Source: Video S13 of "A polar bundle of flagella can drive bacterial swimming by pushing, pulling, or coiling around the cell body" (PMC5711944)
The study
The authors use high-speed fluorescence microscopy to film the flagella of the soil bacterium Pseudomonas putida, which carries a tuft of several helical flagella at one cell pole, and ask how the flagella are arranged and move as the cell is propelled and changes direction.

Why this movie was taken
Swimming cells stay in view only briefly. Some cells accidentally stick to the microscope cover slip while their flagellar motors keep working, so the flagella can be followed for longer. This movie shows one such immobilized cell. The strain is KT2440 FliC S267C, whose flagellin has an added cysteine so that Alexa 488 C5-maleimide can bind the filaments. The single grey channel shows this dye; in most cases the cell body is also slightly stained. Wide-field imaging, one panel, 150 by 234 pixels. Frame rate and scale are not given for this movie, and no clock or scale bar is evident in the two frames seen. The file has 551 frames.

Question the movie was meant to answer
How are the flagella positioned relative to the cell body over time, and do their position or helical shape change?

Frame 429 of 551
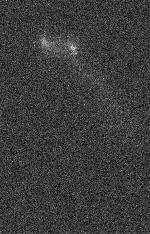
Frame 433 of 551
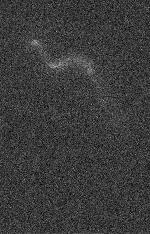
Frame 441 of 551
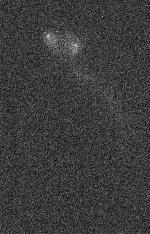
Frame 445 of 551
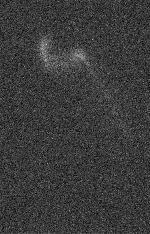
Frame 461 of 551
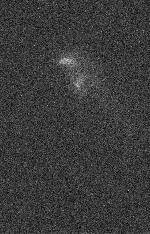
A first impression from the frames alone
On wrapping, the wave reverses relative to the filament base while keeping its direction in space. In pulling, strokes travel from free tip to base. In the wrapped coil they travel away from the flagellated pole, which for a folded-back tuft means base to tip. The direction in space does not change. A filament bent back 180 degrees and spinning about its own helical axis, driven as through a constant-velocity joint, should reverse its wave in space. A coil revolving rigidly around the body, with the same sense and handedness, should not. The movie therefore favours a sleeve revolving around the body. That reading is inference from geometry and depends on the pole being at the near end of the tail.

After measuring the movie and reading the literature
Wrapped bacterial flagella circle the cell like sleeves
In one stuck Pseudomonas putida cell, the corkscrew wave kept running the same way in space when the flagellar tuft folded back around the body, as expected if the tuft circles the body as one unit, which is how the authors already drew it.

Pseudomonas putida carries a tuft of helical flagella at one pole. Here a stuck cell goes from wrapped to pushing to pulling and back to wrapped. The first reader said that when the pulling tuft folds onto the body, the wave keeps its direction in space and so reverses relative to the filament base, and concluded that the wrapped tuft revolves around the body like a sleeve.

What is untested comes first. The decisive test, following a marked filament point around a labelled body and hook, cannot be run on this single-channel movie. Motor rotation, the filament tip and body rotation under the coil are unseen. The comparison rests on one fold in one cell: of three pulling-to-wrapped events opened, only this one could be tested.

The wave observation holds. Strokes run from free end to pole in pulling (direction index +0.93) and from pole to rear when wrapped (+0.89 before, +0.88 after), and outward in pushing (-0.89, -0.92). A paused coil and a blank area give about zero. The pole lies at the near end of the faint body, which shifts only a few pixels. Duplicate frames are absent and about twelve frames cover a turn. In S10 and S12 the wrapped wave runs the same way in the main strip (+0.91, +0.90), though a second strip of S10 is not significant (+0.59, p 0.096).

Three possible refutations were examined. Mean stroke tilt keeps its sign through the fold, but 26% of pulling frames are opposite and the test assumes the same focal side. The period is similar across the fold, 12.8 and 12.2 frames, without visible reversed strokes; but periods elsewhere range from 9.5 to 14.2, so this is weak evidence. The coil's edge moves away from the pole to about the free bundle's length, suggesting the tip is at the far end.

A sleeve revolving around the body explains this most simply; a filament spinning in place with the same motor sense should reverse the wave. Some rolling of the filament cannot be excluded.

The paper already holds the essentials: the bundle circles the body, is left-handed and clockwise in both states, no switch occurs, and the same pole leads. Fig. 5A draws the arrow around the wrapped body; Figs S2 and S3 show stuck cells. Together these require the same wave in space. Rigid rotation against rolling was modelled for Helicobacter suis, and hook redirection inferred for Campylobacter. What is new is one cell's plot of the wave across the fold: real, but largely a consequence of the paper's own account.

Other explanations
1. Folded filament spinning in place, torque turned by the hook, same motor sense and handedness. It predicts the reverse wave. Against: checks, and pole-first swimming of wrapped cells. About 4%.
2. Spinning in place plus a hidden motor reversal. For: gives the same wave; frames 457-484 are too tangled to follow every stroke, and the motor was not seen. Against: similar period before and after, no pause or reversed stroke seen; the authors report no switch. About 4%.
3. Handedness flip with reversed rotation. Against: same mean tilt and transverse motion. For: 26% of pulling frames opposite, and the test depends on the focal side. About 2%.
4. Tip near the flagellated pole. Against: coil edge advance and equal lengths. About 2%; it would affect only the base-to-tip wording.
5. Aliasing, repeated frames or body motion. Against: about 12 frames per turn, continuous strokes, no duplicates, controls near zero. Body drift of 3-7 px is small beside repeated strokes of tens of px. Under 1%.
6. Some rolling of each filament about its own centreline as well as revolving: untested and not excluded; pure rolling would leave the strokes still.

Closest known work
Nearest: PMC5711944 (source, opened), same movie: same handedness, same sense, pole-first swimming and circling, which together imply the finding; it does not state the wave reversal relative to the base.
PMC6158295 (Helicobacter suis, opened): models these two motions, rigid rotation against rolling, argues rolling is transient, leaves its rate undetermined; reports a wrapped bundle rotating around a nearly non-rotating body. No wave direction through a fold in the passages read.
PMC7332011 (Campylobacter jejuni, opened): wrapped left-handed filament rotates around a slowed body; authors infer counterclockwise motors and torque redirected by 180 degrees at the hook. The P. putida account needs no such redirection.
PMC9021275 (model, opened): clockwise torque above a threshold turns pulling into a steadily rotating corkscrew around the body.
PMC12820085 (Caballeronia, opened) and PMC9765564 (P. putida stators, opened): CW rotation linked to wrapping. These papers were read in passages, not whole. The 2017 Shewanella PNAS paper is known only through citations.
Left as new: a one-cell plot of the wave direction and turn period across a fold.

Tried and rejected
Pair-lag velocity fits on S10 and S12 hit their limit and were uninformative; replaced by the Fourier index with shuffles. In S13 those fits gave 5.0 px/frame in pulling and 3.5-4.0 when wrapped; not used as speeds, because wide strips mix axial and transverse motion, so equal wave speed is not claimed. Background flicker gave no usable clock. A roughly 3-frame intensity modulation was not explained. S9 unusable. Not possible here: a labelled hook or body, a marked filament point, a second testable fold.

